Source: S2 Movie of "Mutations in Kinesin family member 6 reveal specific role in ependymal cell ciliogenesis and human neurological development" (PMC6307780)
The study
The authors found a KIF6 frameshift mutation in a child with intellectual disability, and made mouse and zebrafish mutants to test what this kinesin motor protein does in the brain ventricles. The ventricles are lined by ependymal cells, which normally carry tufts of motile cilia that beat and move cerebrospinal fluid near the wall.

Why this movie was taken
It is the mutant half of a pair; S1 Movie shows a heterozygous control. The mouse carries Kif6 p.G555fs, a CRISPR insertion predicted to cut off the C-terminal cargo-binding part of the protein. The freshly dissected brain was cut into thin coronal slices, placed on a coverslip in PBS and filmed live by oblique bright field (Keyence BZ-X800). The text describes lateral ventricle wall explants and gives P21 for the controls; the mutant's exact age is not stated. There is one greyscale panel, with no fluorescent marker; stray particles in the medium can report flow. Frame interval and scale are not given. Many frames in the file are repeats.

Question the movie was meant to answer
Are there cilia along the ventricle wall of this mutant, do they beat, and do particles in the nearby fluid move?

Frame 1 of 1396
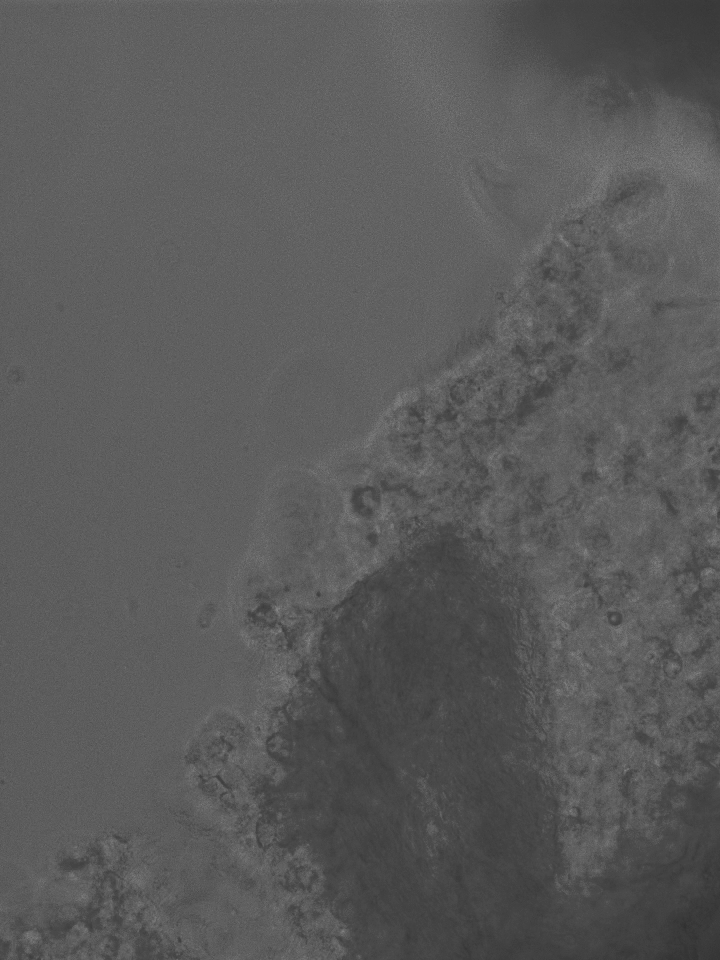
The ependyma, a single layer of cells lining the brain ventricle, forms the boundary between brain tissue and fluid in this mutant slice. In a normal mature lateral ventricle, each ependymal cell carries a tuft of motile cilia; dynein motors slide the microtubules inside each cilium, and the coordinated beating of many tufts drives cerebrospinal fluid along the wall. Kif6 is a kinesin, and p.G555fs is predicted to remove its C-terminal cargo-binding region, so the movie tests whether ependymal cells lacking that region still carry beating cilia and move the fluid, here replaced by PBS.

At the start, the tissue edge is ragged, with rounded cells and pale, swollen bulges protruding into the bath, probably cells damaged or blebbing after slicing. Most of this edge shows no obvious dense ciliary carpet, but a short, faint fringe on the upper slope could be a few cilia or simply frayed membrane; unlabelled cilia are also easily lost in a thick slice. The dense, finely striated tissue behind the edge is possibly a fibre tract or a thicker fold. A few small particles sit in the fluid and can act as flow tracers, but one frame cannot show whether anything beats or drifts.

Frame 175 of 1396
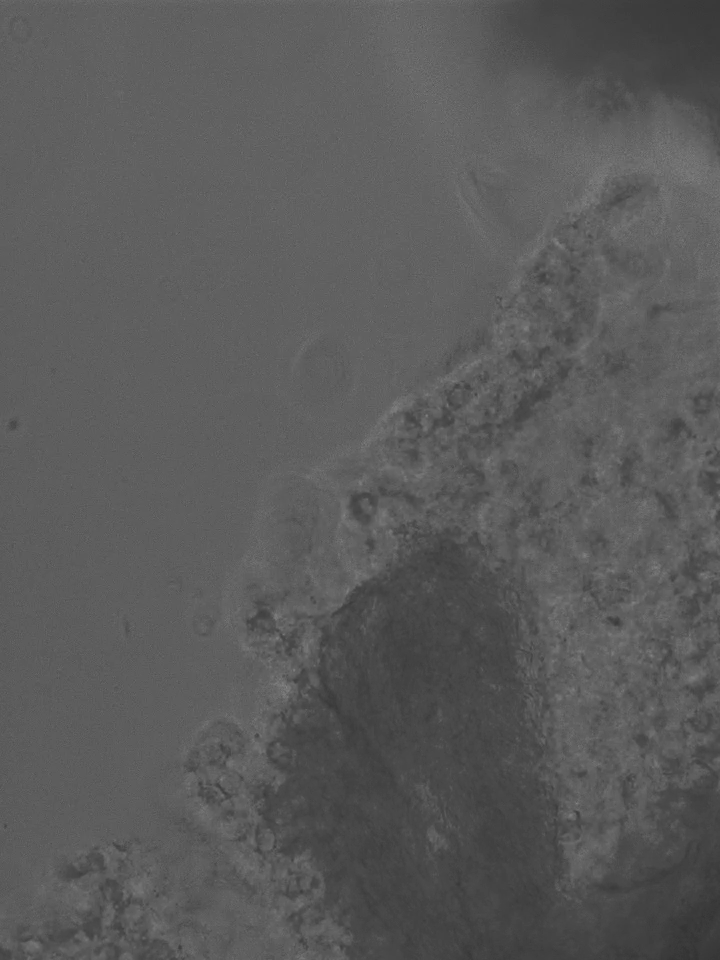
A short patch of this mutant ependyma bears motile cilia: the fringe on the upper slope beats. Its fine streaks rearrange from frame to frame, and brightness there fluctuates about two and a half times more than in the tissue behind, with a regular rhythm that neither that tissue nor the lower bulges share. A frayed membrane in slow fluid would not be expected to keep such a rhythm. The crest at the upper end of the slope flickers more weakly and out of focus, so a second small patch is possible. The bulging lower wall shows no such flicker, so beating is local.

The fluid itself creeps. The particle farthest from the tissue drifts steadily toward the lower end of the slice, one off the lower bulges goes about half as far, and one beside them stays almost still. This fits bulk drift or settling in the bath, slowed by drag at a passive wall. No fast wall-hugging stream crosses the field, so the fringe is too short or too weak to move the fluid broadly.

The wall keeps its form. A pale round body off the wall becomes clearer, probably a loose cell or bleb entering focus; the focal plane has also shifted within the tissue, so altered cell outlines are not evidence of cell swelling or death.

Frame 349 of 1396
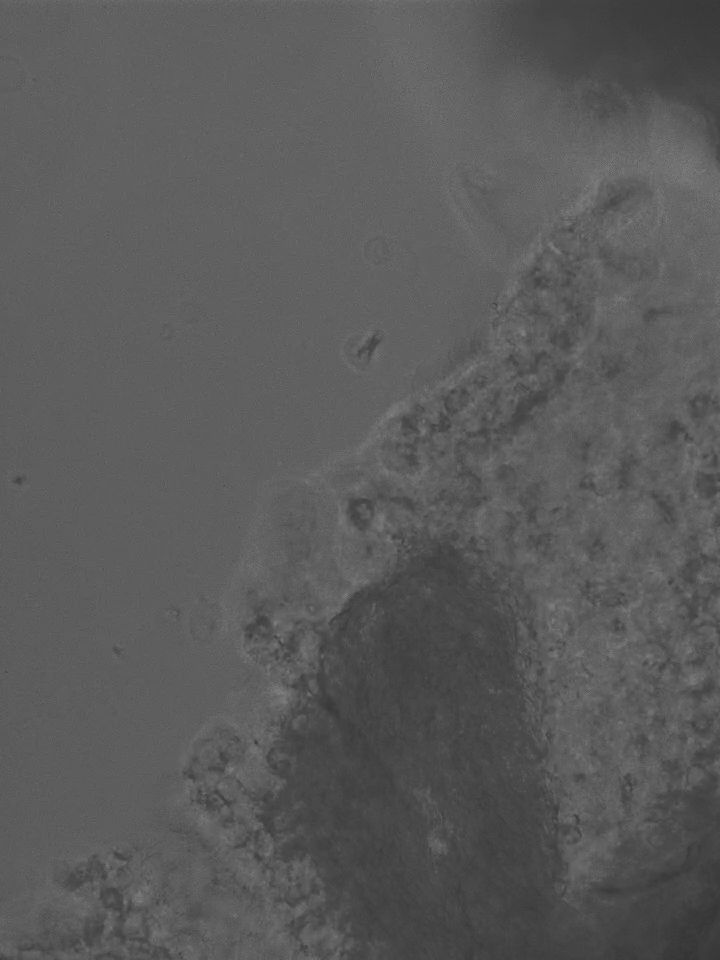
Fluid beside the beating fringe of this mutant ependyma starts to move against the bath drift. A body off the upper slope travels upslope and equally toward the wall, and it gains speed as it nears the fringe, from a slow creep to about twice the pace of the farthest tracer. Tracers far from the wall continue toward the lower end of the slice, and those beside the bulging edge move less, so uniform bulk drift cannot explain the pattern. The fringe still flickers rhythmically, and the approach is what cilia drawing fluid toward themselves would produce. One tracer, also changing depth, is not enough to prove it, and an eddy in the bath remains possible.

That body, which I earlier called a loose cell or bleb, sharpens from a pale ring into a dark, irregular fragment, so it is more likely debris moving into focus, perhaps by sinking.

The wall keeps its shape, and along the lower bulges there is neither flicker nor fast flow, so any pumping is confined to a small part of this ependyma.

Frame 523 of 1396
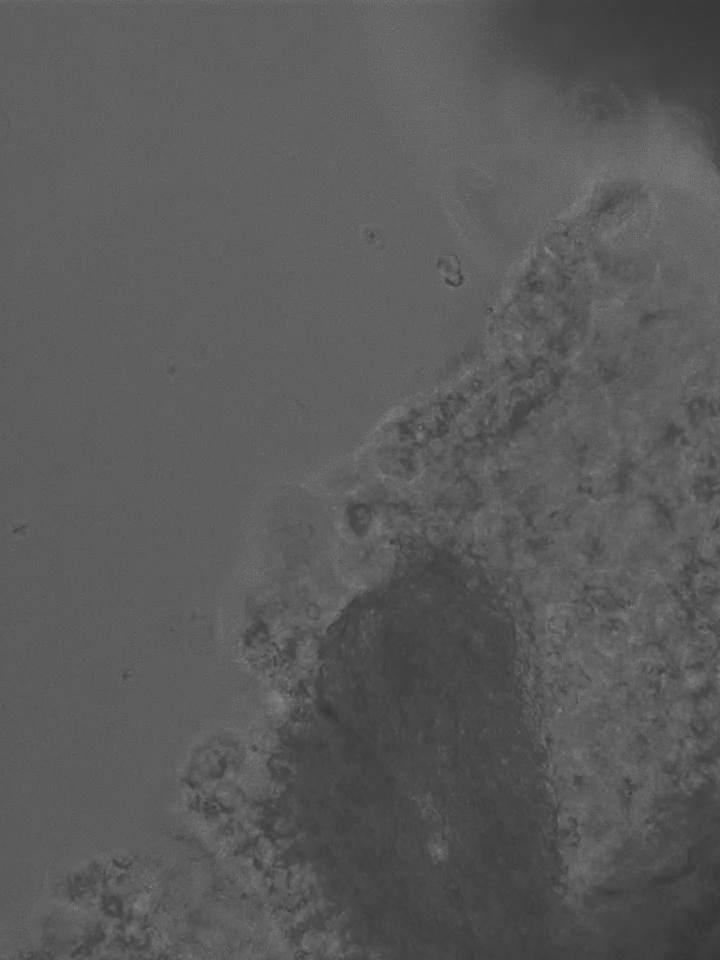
Fluid off the upper slope of this mutant ependyma is pulled past the beating fringe, which makes local ciliary pumping probable. The dark fragment travels up the slope a few cell widths from the wall, moves fastest as it comes alongside the fringe, at about three times the pace of the farthest tracer, then slows to about half its peak. Over the whole stretch it covers about twice the distance of the far tracers, which still move toward the lower end of the slice, while a particle between the two streams, sharpening as it enters focus, shifts little.

The fragment also turns steadily, in the sense expected if fluid on its wall side moves upslope faster than fluid farther out. Passive flow slowed only by a still wall would tend to turn it the other way. The fringe keeps its rhythmic flicker, so a driver sits at the right place on the wall; irregular sinking or a bath eddy could still contribute.

Beside the lower bulges, where no flicker is found, fluid remains slow and the wall keeps its form.

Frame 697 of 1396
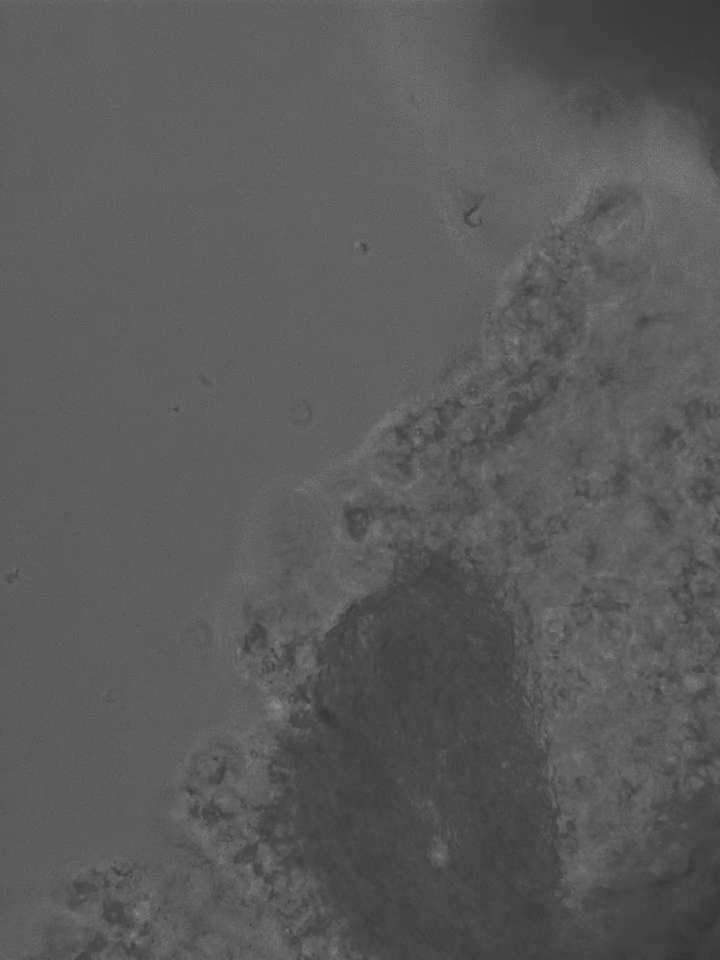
The fluid beside the upper slope keeps circulating, and a second tracer now supports local pumping by the beating fringe of this mutant ependyma. A pale round body off the lower part of that slope, closer to the wall than the downward stream, creeps upslope, while tracers farther out run the other way. The particle between the streams edges away from the wall and then downslope, covering little ground.

The dark fragment still climbs past the slope, but its speed falls by more than half as it leaves the fringe behind, while the farthest tracer keeps a steady pace. Weak driving confined to a short row of motile cilia would give this pattern, because the push fades within a short distance of the cilia. The fragment changing depth could add to the slowing.

The fringe persists as short, fine streaks that flicker rhythmically. A near-wall body beside the lower bulges hardly moves and no flicker is found there, so pumping is patchy and not spread along the whole wall.

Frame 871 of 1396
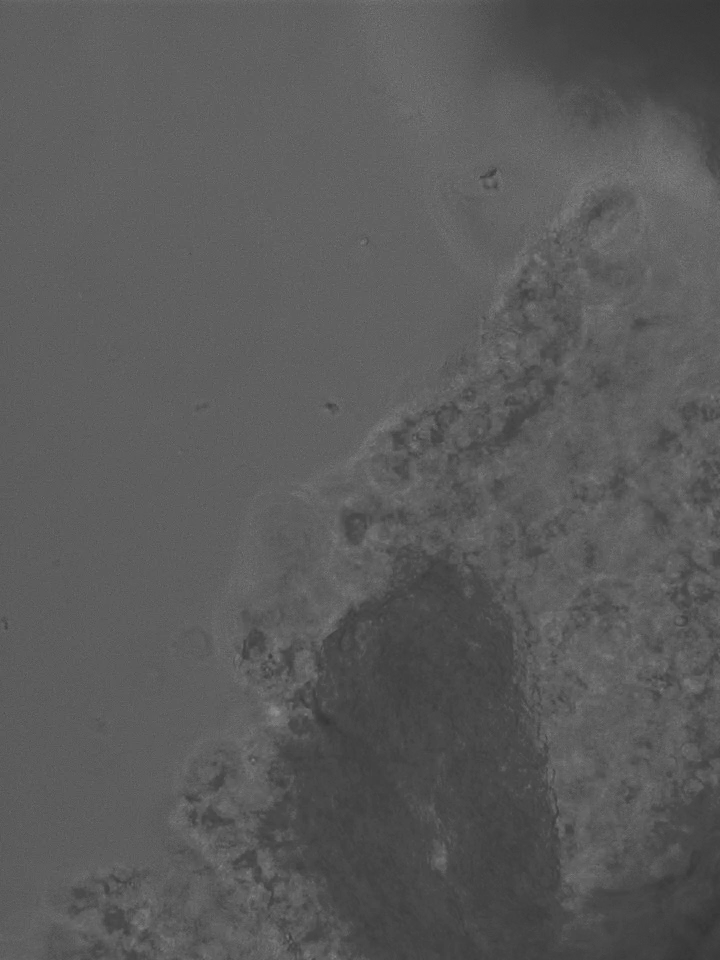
The fluid keeps its two opposing streams beside this mutant ependyma, and the upslope stream now has a clearer inflow side. The pale round body off the lower slope moves steadily upslope and closer to the wall, toward the beating fringe, while the dark fragment beyond the fringe continues upslope at a similar slow pace. A short patch of motile cilia would draw fluid in on one side and push it out on the other. The body has sharpened into a dark speck, so it is probably debris changing depth, and its path is not a pure flow line.

The particle between the streams hovers and blurs, ending slightly upslope, so it probably sits where the streams nearly cancel. Farther out, tracers still run downslope, the farthest fastest, so a bath current persists too. Specks off the lower bulges creep downslope at about half that pace, as they would past a passive wall. The fringe still flickers with its regular rhythm and the bulges do not.

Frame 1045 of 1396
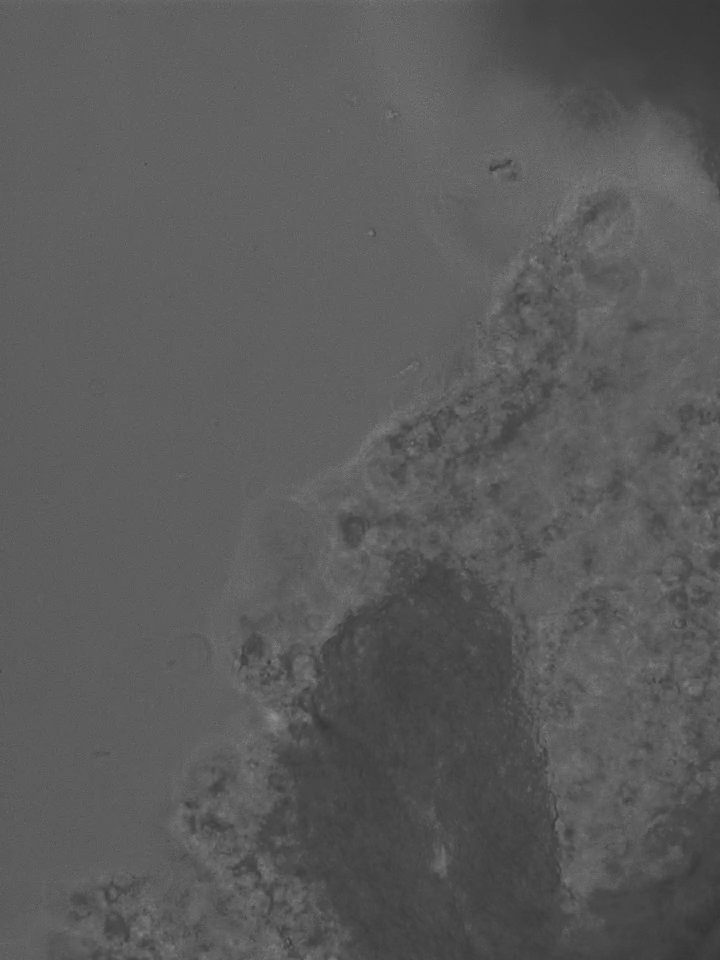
The pull of the beating fringe on the upper slope now has strong support: the small body climbing toward that part of the mutant ependyma speeds up about sixfold as it approaches. It hardly moves at first, then takes ever longer steps upslope, and reaches the lower end of the streaks at between three and four times the pace of the far tracers. Passive flow along a still wall should slow near the surface, so an accelerating approach favours a driver on the wall, and the rhythmic flicker of the fringe shows motile cilia at that place. The body also blurs into a pale sliver, so sinking or rising into a faster layer could contribute.

Beyond the fringe, the dark fragment only creeps on, and a newly visible particle farther out edges away from the wall. Tracers far from the tissue still run downslope, while one nearer in drifts down and inward, consistent with a weak loop fed from the lower slope, on top of bath drift.

Specks off the lower bulges keep creeping downslope at about half the far pace, with no flicker on the wall beside them, so pumping is local. The wall itself is unchanged.

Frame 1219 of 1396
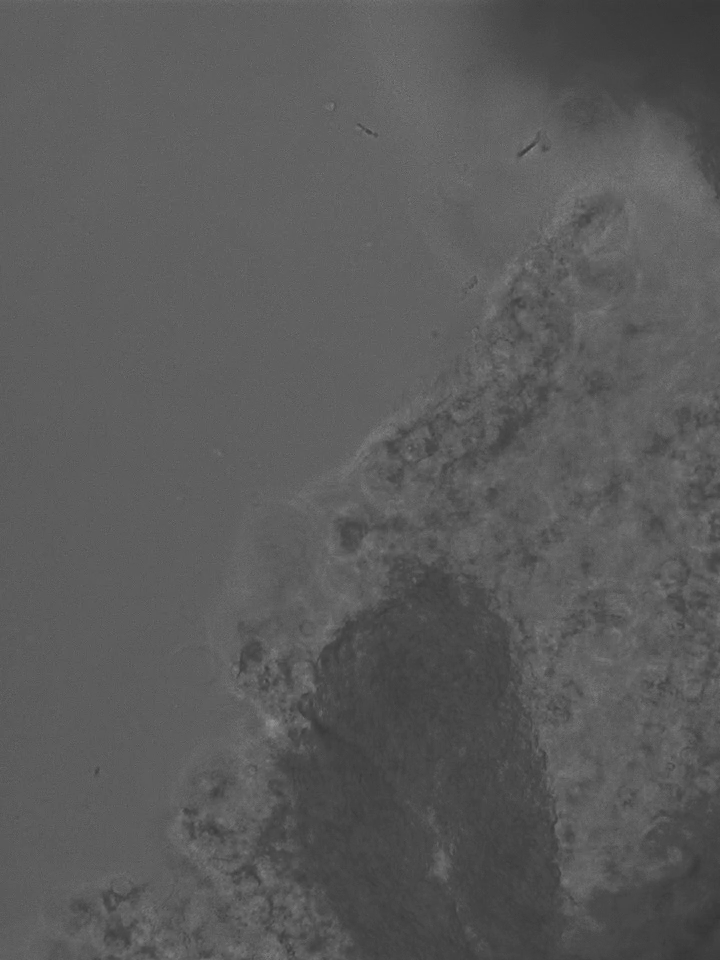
The fluid is carried past the beating fringe on the upper slope of this mutant ependyma and slows beyond it, as expected if a short patch of cilia is pumping. The body that accelerated toward the fringe can be followed past it: it is fastest at the lower end of the streaks, passes them a little more slowly, then falls to about a quarter of its peak speed. A second small speck repeats this on nearly the same route, slightly farther from the wall, speeding up to a similar peak at the lower end of the streaks and roughly halving its pace once past them. Two bodies speeding up and slowing at the same place make chance sinking or a passing eddy a weak explanation, and the fringe flickers there throughout, so its motile cilia are very probably the driver.

The outflow side also fits a loop: beyond the slope, two small particles drift downslope and slightly away from the wall. The particle between the streams barely moves, near the loop's probable centre. The dark fragment keeps creeping upslope and turning.

Off the lower bulges the wall shows no flicker and specks only drift slowly downslope. The wall is unchanged.

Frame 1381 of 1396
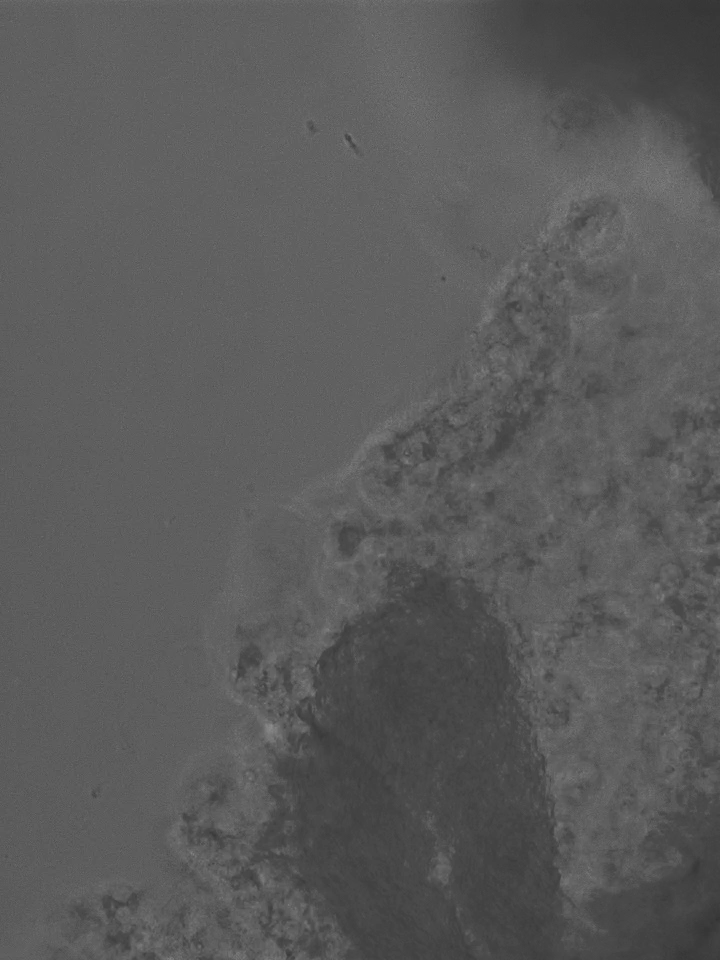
The circulation beside this mutant ependyma persists as the movie nears its end. Just beyond the fringe, the second speck climbs upslope at an almost even pace, while the body ahead of it, closer to the wall, covers roughly half that distance and slows further. This fits a push that fades downstream of a short patch of motile cilia, although drag at a passive wall would also hold back the nearer body.

On the outer side, the two particles beyond the slope continue downslope and away from the wall, which extends the likely return limb of the loop. The dark fragment creeps on and blurs, so it is probably changing depth and is now a poor tracer. Off the lower bulges, drift remains slow.

The fringe still flickers, but its excess over the tissue is only about half of what it was at the start, and its rhythm is less distinct. The cilia may be tiring in the bath, or the patch may be leaving focus as the slice shifts. The rest of the wall keeps its form and, apart from a faint flicker at the crest of the slope, shows no beating carpet and no fast near-wall flow, consistent with ependymal cilia that are sparse over most of this wall.

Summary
In a normal brain, beating tufts of ependymal cilia push cerebrospinal fluid along the ventricle wall. In this Kif6 mutant slice, most of the ragged, blebbed wall shows no ciliary carpet, but a short fringe on the upper slope carries motile cilia. Its streaks rearrange from frame to frame and flicker rhythmically, about two and a half times above the tissue level at first and fading by the end (frames 1–1381). The crest of the slope flickers more weakly and may hold a second patch; the lower bulges do not flicker. Tracers report the effect. Far from the wall they drift steadily downslope, and off the lower bulges at about half that pace. Beside the fringe they go the other way. A dark fragment (frames 175–697), a small body (frames 871–1219) and a second speck (frames 1105–1381) each speed up toward the fringe, peak near its lower end at three or more times the far pace, and slow beyond it. Particles farther out move downslope and away from the wall, a likely return limb. The wall keeps its form, although the slice shifts slightly downslope. The frame interval and scale are unknown, so no true speeds or beat frequency can be given.

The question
Cilia: yes, but visible in only one short patch, perhaps two. Beating: yes, in that fringe, by its local rhythmic flicker; single strokes cannot be followed and the true frequency is hidden by the sampling. Particle movement: yes, but slow, with a weak upslope stream confined to the fringe against a downslope bath drift. In the heterozygous control movie, flicker runs along the whole visible wall, at least five times the tissue level, and many tracers stream past. The contrast fits sparse cilia in the mutant with local pumping only. It matches other work on this allele, which found fewer ependymal cilia and slower, more tortuous bead transport on the ventricle wall, and cultured cells with normal, faint or no ciliary motion (PMC10924229). The two movies differ in focus, contrast and tissue preservation, unlabelled cilia can be missed in a thick slice, and slicing may have stripped cilia. One pair of slices therefore cannot measure the loss or attribute it to Kif6.

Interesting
1. Some mutant cells still build working cilia, so the C-terminal part of Kif6 is not strictly needed for beating. A shortened Kif6 with its motor domain still walks along microtubules in vitro (PMC10924229), so residual motor activity is one guess; another kinesin is a second. Confidence is high for local beating and low for the mechanism. Staining the same slice for acetylated tubulin and FOXJ1 would show whether the bare cells lost their cilia or never made them; inhibiting dynein should stop the flow.

2. Tracers near the fringe consistently go upslope, against the outer drift, so the surviving cilia probably share a beat direction. Yet basal-body polarity is disturbed in this mutant (PMC10924229). Polarity may survive within small patches. Confidence is low. Basal-foot orientation inside and outside beating patches would test it.

3. The rhythm of the fringe shifts gradually through the movie while its flicker fades. The beat rate may be changing as the slice ages in plain saline, or focus may be drifting, which could explain the fading but not easily the rhythm. Because of the sampling, it is unclear whether the beat slows or quickens. High-speed imaging at fixed focus and temperature would tell.

4. Pale, swollen bulges persist along the lower wall, where no beating is found. Slicing damage is likelier than mutant fragility. Viability dyes and blinded bleb counts in mutant and control slices would separate these.

